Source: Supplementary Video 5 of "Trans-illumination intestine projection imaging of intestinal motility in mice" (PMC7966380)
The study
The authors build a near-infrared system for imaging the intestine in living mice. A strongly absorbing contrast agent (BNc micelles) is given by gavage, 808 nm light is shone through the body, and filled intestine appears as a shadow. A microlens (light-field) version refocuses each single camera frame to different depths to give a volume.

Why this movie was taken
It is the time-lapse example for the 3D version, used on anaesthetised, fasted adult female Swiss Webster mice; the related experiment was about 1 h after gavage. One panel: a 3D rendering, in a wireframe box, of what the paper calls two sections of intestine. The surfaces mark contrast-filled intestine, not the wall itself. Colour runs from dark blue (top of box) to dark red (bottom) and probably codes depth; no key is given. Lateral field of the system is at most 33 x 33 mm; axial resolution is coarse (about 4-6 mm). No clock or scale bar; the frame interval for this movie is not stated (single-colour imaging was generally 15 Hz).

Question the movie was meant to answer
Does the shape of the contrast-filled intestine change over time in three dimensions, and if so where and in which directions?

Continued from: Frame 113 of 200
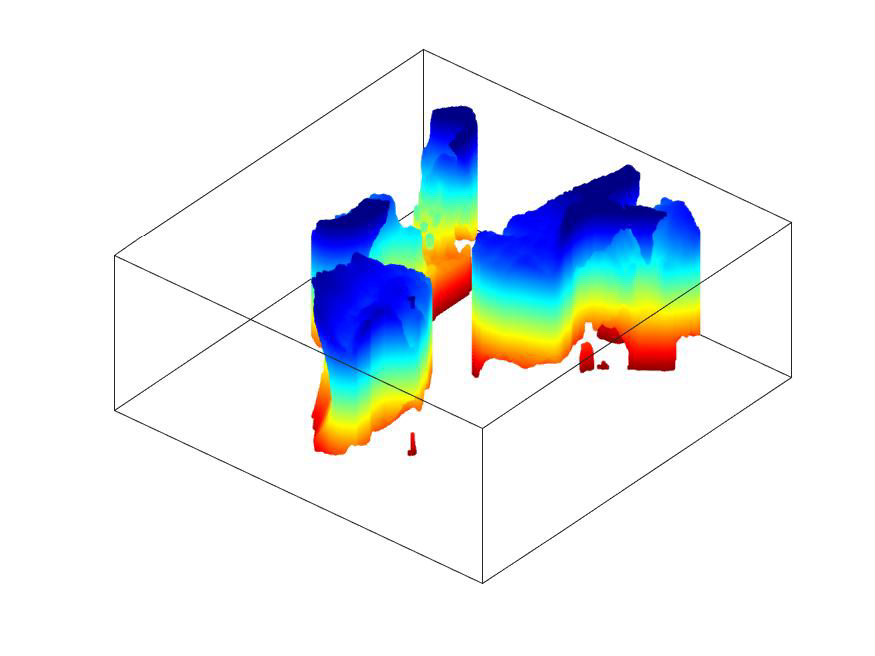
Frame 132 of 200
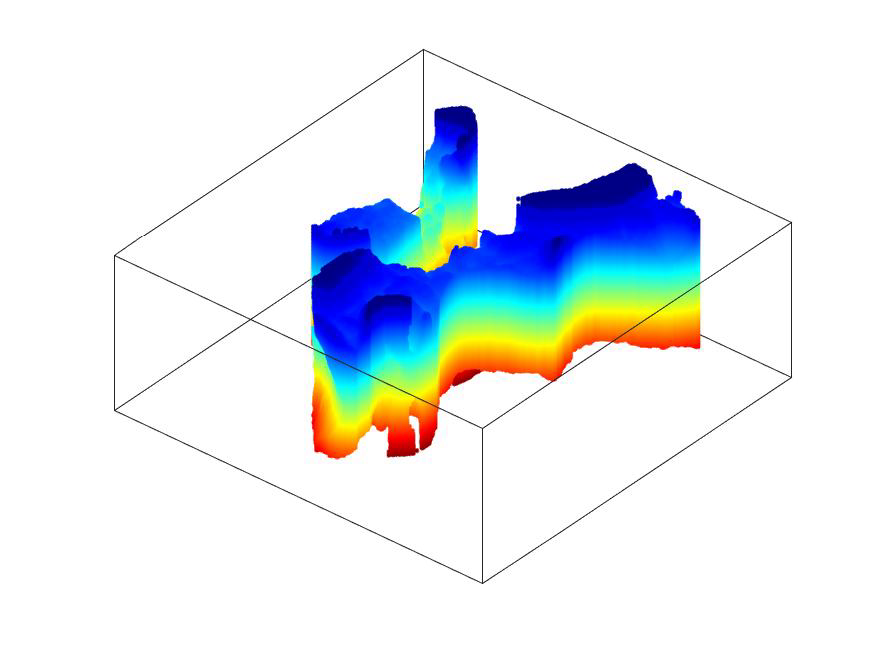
The lumen near the broader section's inner end probably reopens as its circular muscle relaxes. The whole-volume jump carries the gap slightly further toward the elongated section for one frame; both faces then drift back outward together as the gut settles. After that the gap narrows from both sides, with nothing else changing abruptly, and closes through its visible depth. It closes where it opened, so its excursion was displacement, and this cycle shows no net travel, unlike the first, whose gap crept outward. Opening and closing in one place fits segmentation, though two loops sliding apart and back remain possible, particularly as a crease persists.

The indentation toward the broader section's outer end fills before the gap closes, so that refilling does not depend on contents crossing it. Its shallow flap and deep block vanish in this period, while matching shallow and deep extensions later appear on the elongated section's near end; axial blur around locally denser contrast explains both better than vertical gut movement. The near end's back rim sinks, and the slit above the joining stretch's deep remnant fills over the calmer frames, suggesting relaxation there or simple recovery from the jump.

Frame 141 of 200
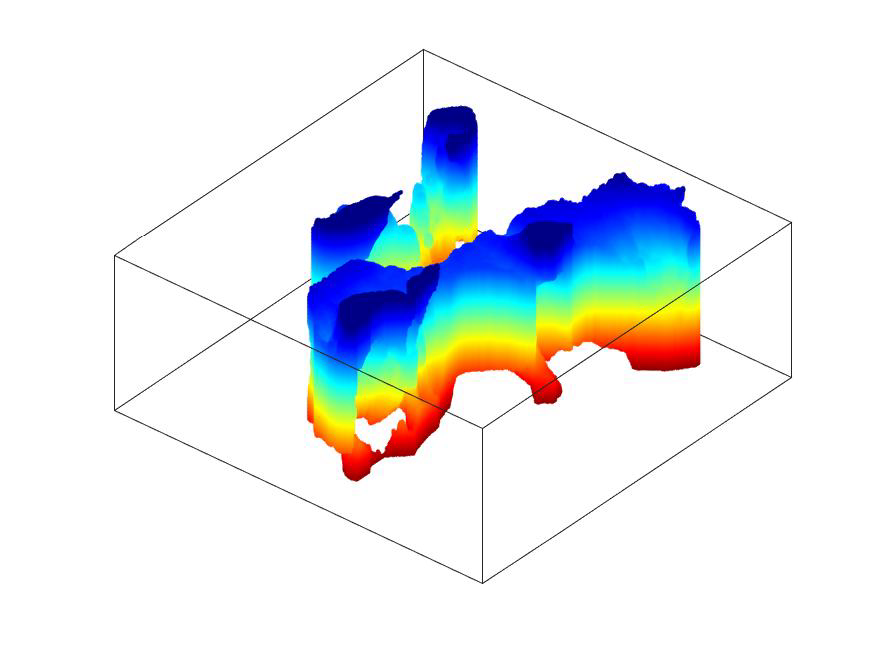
Most of the change in this interval is another whole-volume jump, in its last two or three frames. The stretch joining the elongated section's ends drops sharply, the near end's back rim becomes a solid shallow block, the broader section's flank notch cuts in as its shallow shelf is lost, and deep contrast appears under the near end, flank and outer end. Jumps have now come six times, 21 to 30 frames apart, so this loose rhythm supports breathing over chance coincidence of muscle events.

Before the jump, slower changes point to local activity. In the elongated section, small shallow fragments gather along the near end's back rim while the stretch beside the far end thins slightly, so circular muscle may be squeezing contents from one to the other. That pairing was seen before, but then too it fell in a jump, so the repetition adds little support for displacement of contents. In the broader section, the flank notch sharpens gradually. The lumen stays joined wherever it was divided before, and the crease persists. I see no travelling ring.

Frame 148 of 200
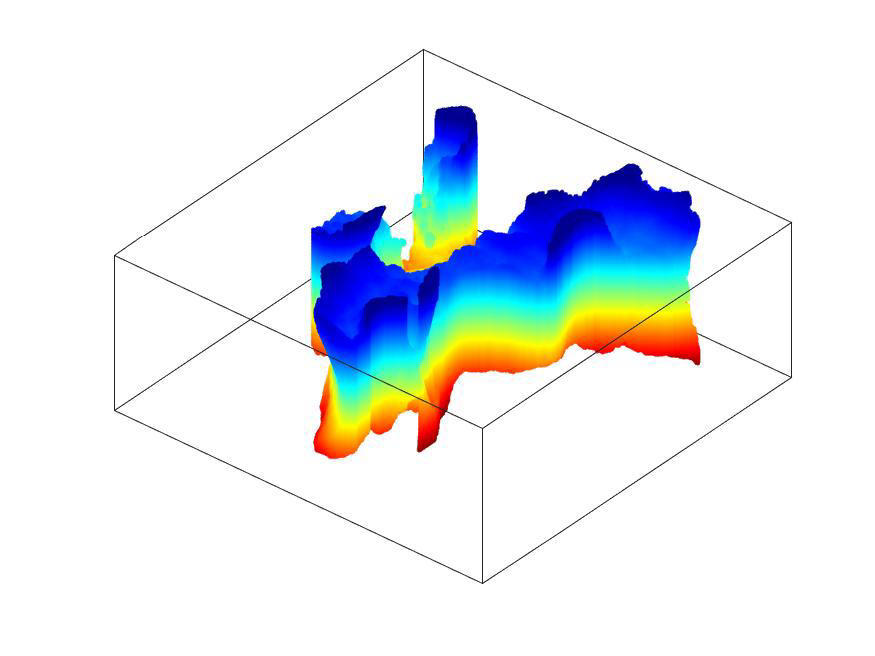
The elongated section's circular muscle probably keeps squeezing the joining stretch. Its deep remnant shrinks further, and by the end a small open gap separates it from the far end, whose inner shoulder has stepped back. The near end's back rim falls and turns ragged while this narrowing continues, so my suggestion that squeezed contents were building that rim now looks weaker.

In the broader section, the flank notch fills from an abrupt step into a smooth curve, consistent with local relaxation, and both former constrictions stay open. The outer face, flat at first, is drawn in at mid-depth in the last frames, repeating its earlier emptying, or perhaps sliding at the volume's edge.

The deep contrast that appeared under both sections is largely lost together midway, leaving a tongue at the crease. This synchronous reversal supports a body movement or reconstruction shift over local motility, and means some notch smoothing may share that cause. I see no travelling ring.

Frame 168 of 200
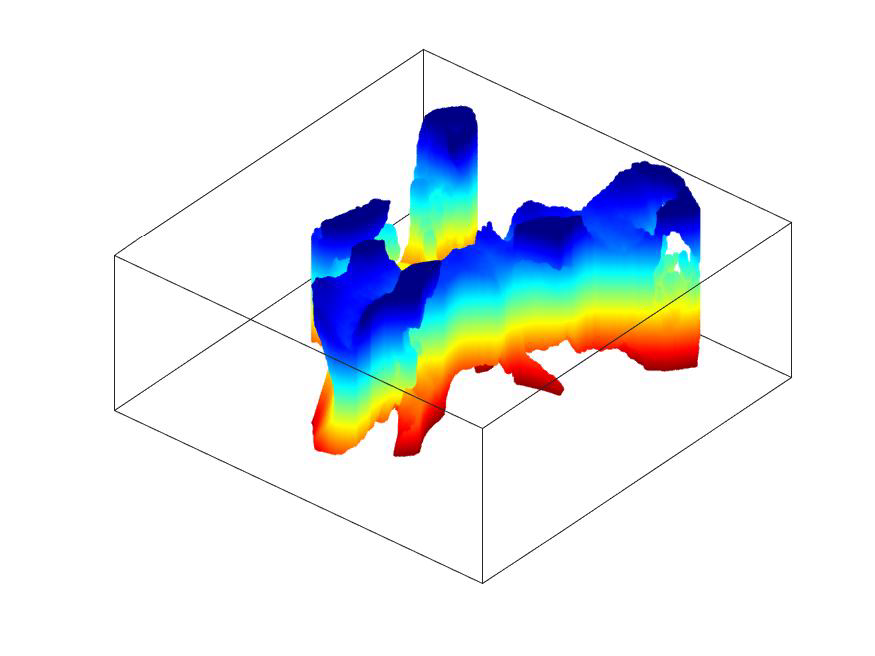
The circular muscle of the broader section probably closes at two sites at once, trapping a short plug of contents between them, the strongest sign of segmentation so far. After the shallow rim sinks over several frames, both gaps open in one step, with no whole-volume jump under way. One lies just outside the crease and a wider one lies further out. Both earlier breaks opened between these positions, where the plug now sits. Squeezing on either side of a stretch that was previously empty is what alternating segmentation would do, though one example cannot establish it.

The inner gap closes first while the outer gap widens slightly; the outer gap then narrows from both sides. These offset timings argue against a uniform intensity change or whole-body shift, though thin contrast near threshold remains possible. The last contact across the outer gap comes as another whole-volume jump begins, so displacement may have completed it. The full-depth cuts may be axial blur, and reopening in this order does not show a travelling ring.

The outer end is drawn in deepest while both gaps are open, and refills before the outer one closes. The hole in its face and the deep fragments arrive only with the jump. In the elongated section, the back rim rebuilds while an open slit remains beside the far end, so displacement of contents is again possible.

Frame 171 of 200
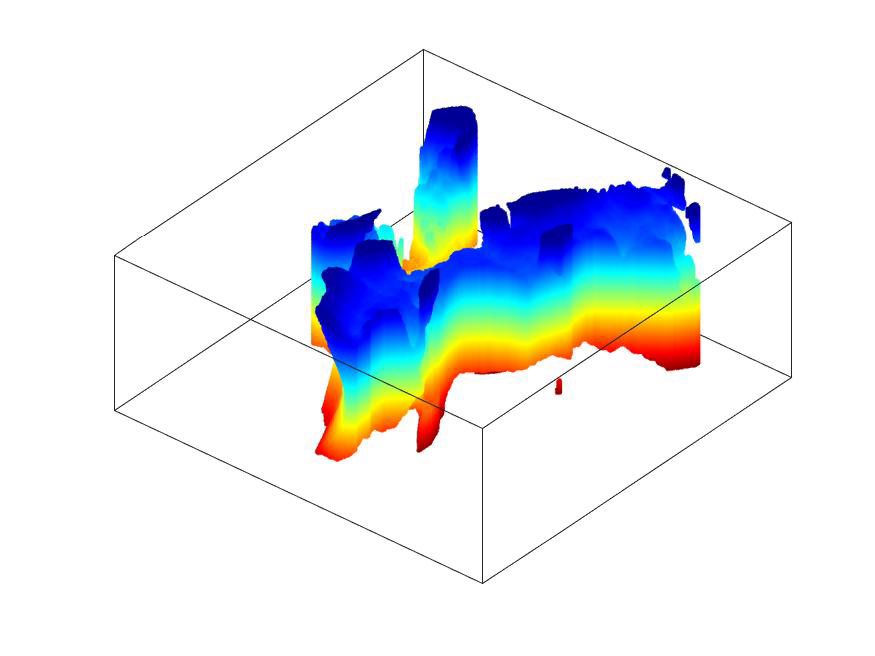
The gut is probably settling from the whole-volume jump, because both sections change together and by smaller amounts at each step. In the broader section, the outer dome that rose with the jump sinks to a low, ragged rim, leaving detached shallow fragments at the corner. Meanwhile a shallow column reappears on the opposite rim further in, and the shelf beside it widens until only a slit divides them. The same order, outer loss with inner regrowth, followed an earlier jump, so its return is better explained by recovery from displacement, or by faint contrast recrossing threshold, than by muscle driving contents inward. The broader section stays joined at each former constriction, so some contents could pass, but I see no flow and no travelling ring.

The outer face opens along its upper edge while its pitted mid-depth surface smooths, unlike the earlier mid-depth retreats; contents may be thinning there.

The elongated section's near end draws in on its outer flank and fills slightly toward the crease, perhaps the same settling. The deep fragment dwindles to a speck, supporting my view that it came with the jump and not from bowel moving in depth.

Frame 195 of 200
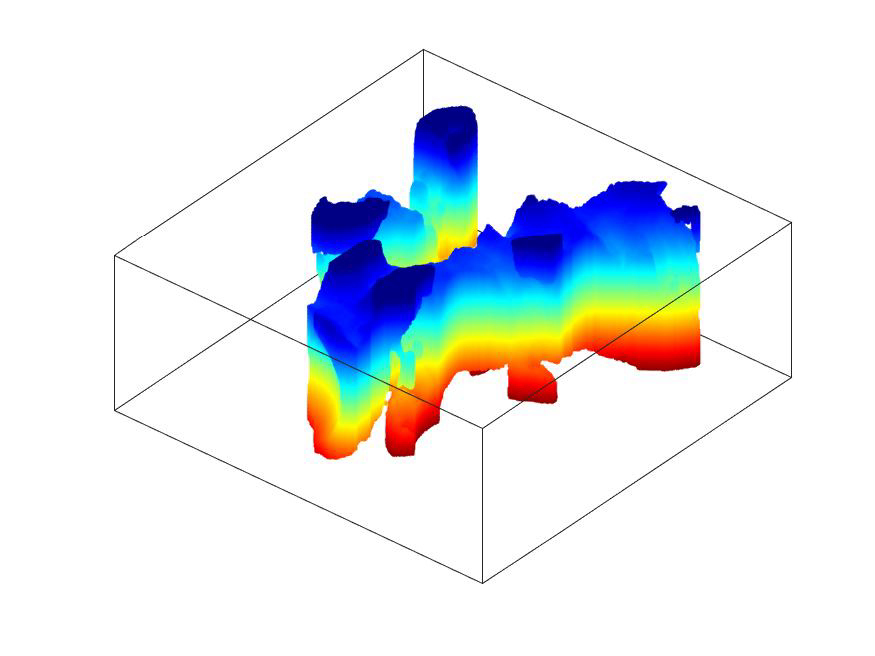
The elongated section's circular muscle probably relaxes along its joining stretch. Contents creep back, closing the slit beside the far end around mid-interval, then build a broader bridge. The near end's back rim grows into a solid shallow block as the stretch refills, so it need not be fed by squeezing that stretch, as I suggested before. Late on, the near end swells along its outer flank, reversing its earlier draw-in. All this happens slowly, over many frames without a whole-volume jump, so it is the interval's best evidence of motility.

In the broader section, the slit in the shallow shelf fills during the same calm, and the lumen stays joined wherever it divided before.

A new jump then arrives in the last two frames. The shelf collapses at its inner end, the outer dome rises, deep and shallow blocks reappear on the flank, and small openings appear through the deeper half of the crease. Because earlier jumps also removed the shelf and brought up deep fragments, this collapse does not show contents shifting outward. The parting at the crease may likewise be displacement, so it hardly favours two abutting loops over one lumen. The shallow flap there had faded, returned and enlarged before this, without settling the matter.

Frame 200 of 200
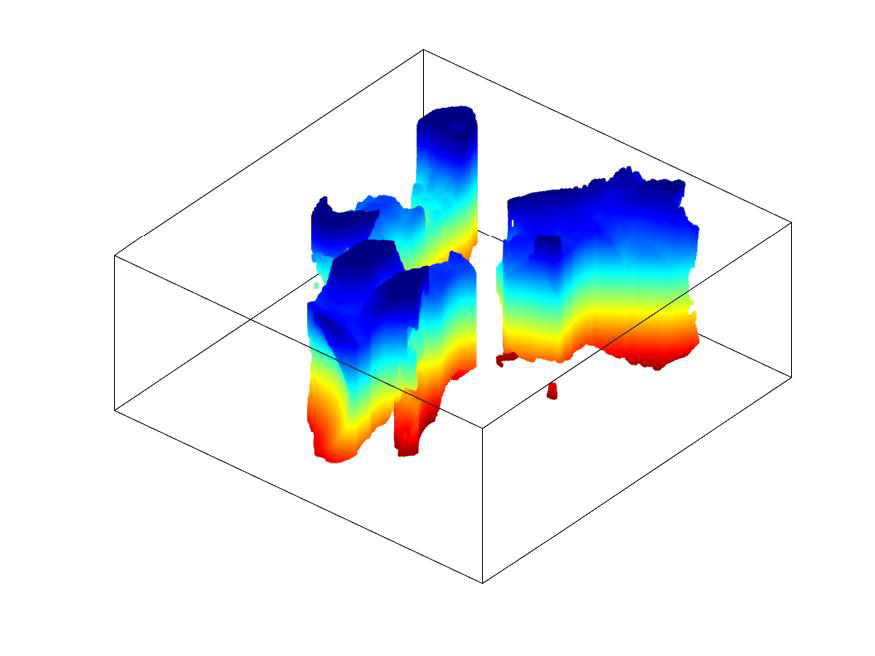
The movie ends with the broader section's contents divided again, probably because a thin stretch of lumen narrows while the gut is settling from the latest jump. Thinning starts along the shallow rim, where a notch deepens over two frames while deep contrast below also shrinks; the last step then cuts through the visible depth. The gradual onset supports local narrowing by circular muscle, but an earlier division also appeared during a jump, so displacement or thin contrast dropping below threshold may have completed this one. The division is seen in one frame only.

The gap lies outside the crease, slightly outward of where two earlier divisions opened and well inside the outer of the paired gaps. The narrowing therefore recurs within the same part of the loop and not at one exact site.

Just outside the gap, shallow contrast builds into a broad shelf as the notch deepens. Contents may be squeezed there, but the shelf has regrown after earlier jumps without any division. The outer face becomes ragged only late, and the openings at the crease close. The elongated section's joining stretch stays filled. Overall, the movie shows repeated, reversible lateral reshaping on top of rhythmic whole-gut movement, but not independent motion in depth or proven peristalsis.

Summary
Two kinds of change overlap in the contrast-filled lumen. The surfaces are casts of contents; the wall is not seen. First, both sections jump together for about five frames, eight times, near frames 12, 34, 62, 83, 113, 141, 167 and 196, with deep contrast surging and then mostly subsiding. This is probably breathing, which displaces mouse abdominal organs (PMC10164931). Second, slower local changes between jumps probably reflect circular muscle, paced by interstitial cells of Cajal and controlled by enteric neurons.

The two sections meet at frame 13, during a jump, and a crease never shows whether they share a lumen. The broader section's contents divide at 63 and rejoin at 80, divide at 108 and rejoin at 124, divide at two sites at 155 and rejoin at 159 and 166, and are divided again in the last frame. The elongated section's joining stretch empties around 43–48, refills by 73, narrows near 113 and 141–148, and refills by 195. The broader section's outer end empties and refills, most clearly at 89–103. These local, reversible changes fit segmentation and mixing better than peristalsis, although thresholding and loop sliding remain possible.

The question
The movie answers partly. The filled lumen clearly changes shape, mainly laterally, along the length of each section. Six of the ten openings and closings of gaps fall between jumps (80, 108, 124, both at 155, and 159), as do the joining stretch's emptying at 43–48 and its refilling around 184–192; these are the strongest evidence for local motility. The contact at 13, the division at 63, the rejoining at 166 and the division at 200 occur during jumps or as they subside, so displacement may contribute. Change in depth is unproven: most cuts span the full depth, paired shallow and deep extensions suggest axial blur, and deep fragments surge with the jumps. The first gap crept outward by more than its opening width between 63 and 79, but the second closed where it opened, so no consistent direction of propulsion appears. The unknown frame interval prevents calculating rates.

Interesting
First, the jumps recur every 21–30 frames, about 26 on average. The paper's two-dimensional movie of an anaesthetised mouse (Supplementary Video 4) shows brief shifts and returns of the gut every 20–21 frames on average, which supports breathing. Rate alone would not exclude slow waves: if this movie ran at 15 Hz, which is not stated, 26 frames would be about 34 per minute, close to the roughly 40 per minute known for proximal mouse small intestine (PMC7817771). Confidence is moderate. A breathing sensor with camera timestamps, or a short ventilator pause, would separate them.

Second, gaps recur within one part of the broader section without using fixed sites. The breaks at 63 and 108 open at the same place, overlapping the gap at the start; the paired gaps at 155 open on either side of it, trapping contents there; the last opens slightly outward. This could be alternating segmentation, or one thinly filled stretch repeatedly crossing threshold. Confidence is moderate for the positions, low for cause. Imaging labelled wall muscle with contrast, before and after blocking contraction with nicardipine, would test this.

Third, apparent exchange between the outer end and the inner shallow shelf at 83–89 and 168–171 follows a jump both times, so it is weak evidence for contents moving back and forth. The joining stretch's slow emptying and late refilling do not coincide with a division, so the sections may be separately controlled. Confidence is low with so few events. Integrating absorbance without a threshold, gated to breathing, and micro-CT of the loops would test both.

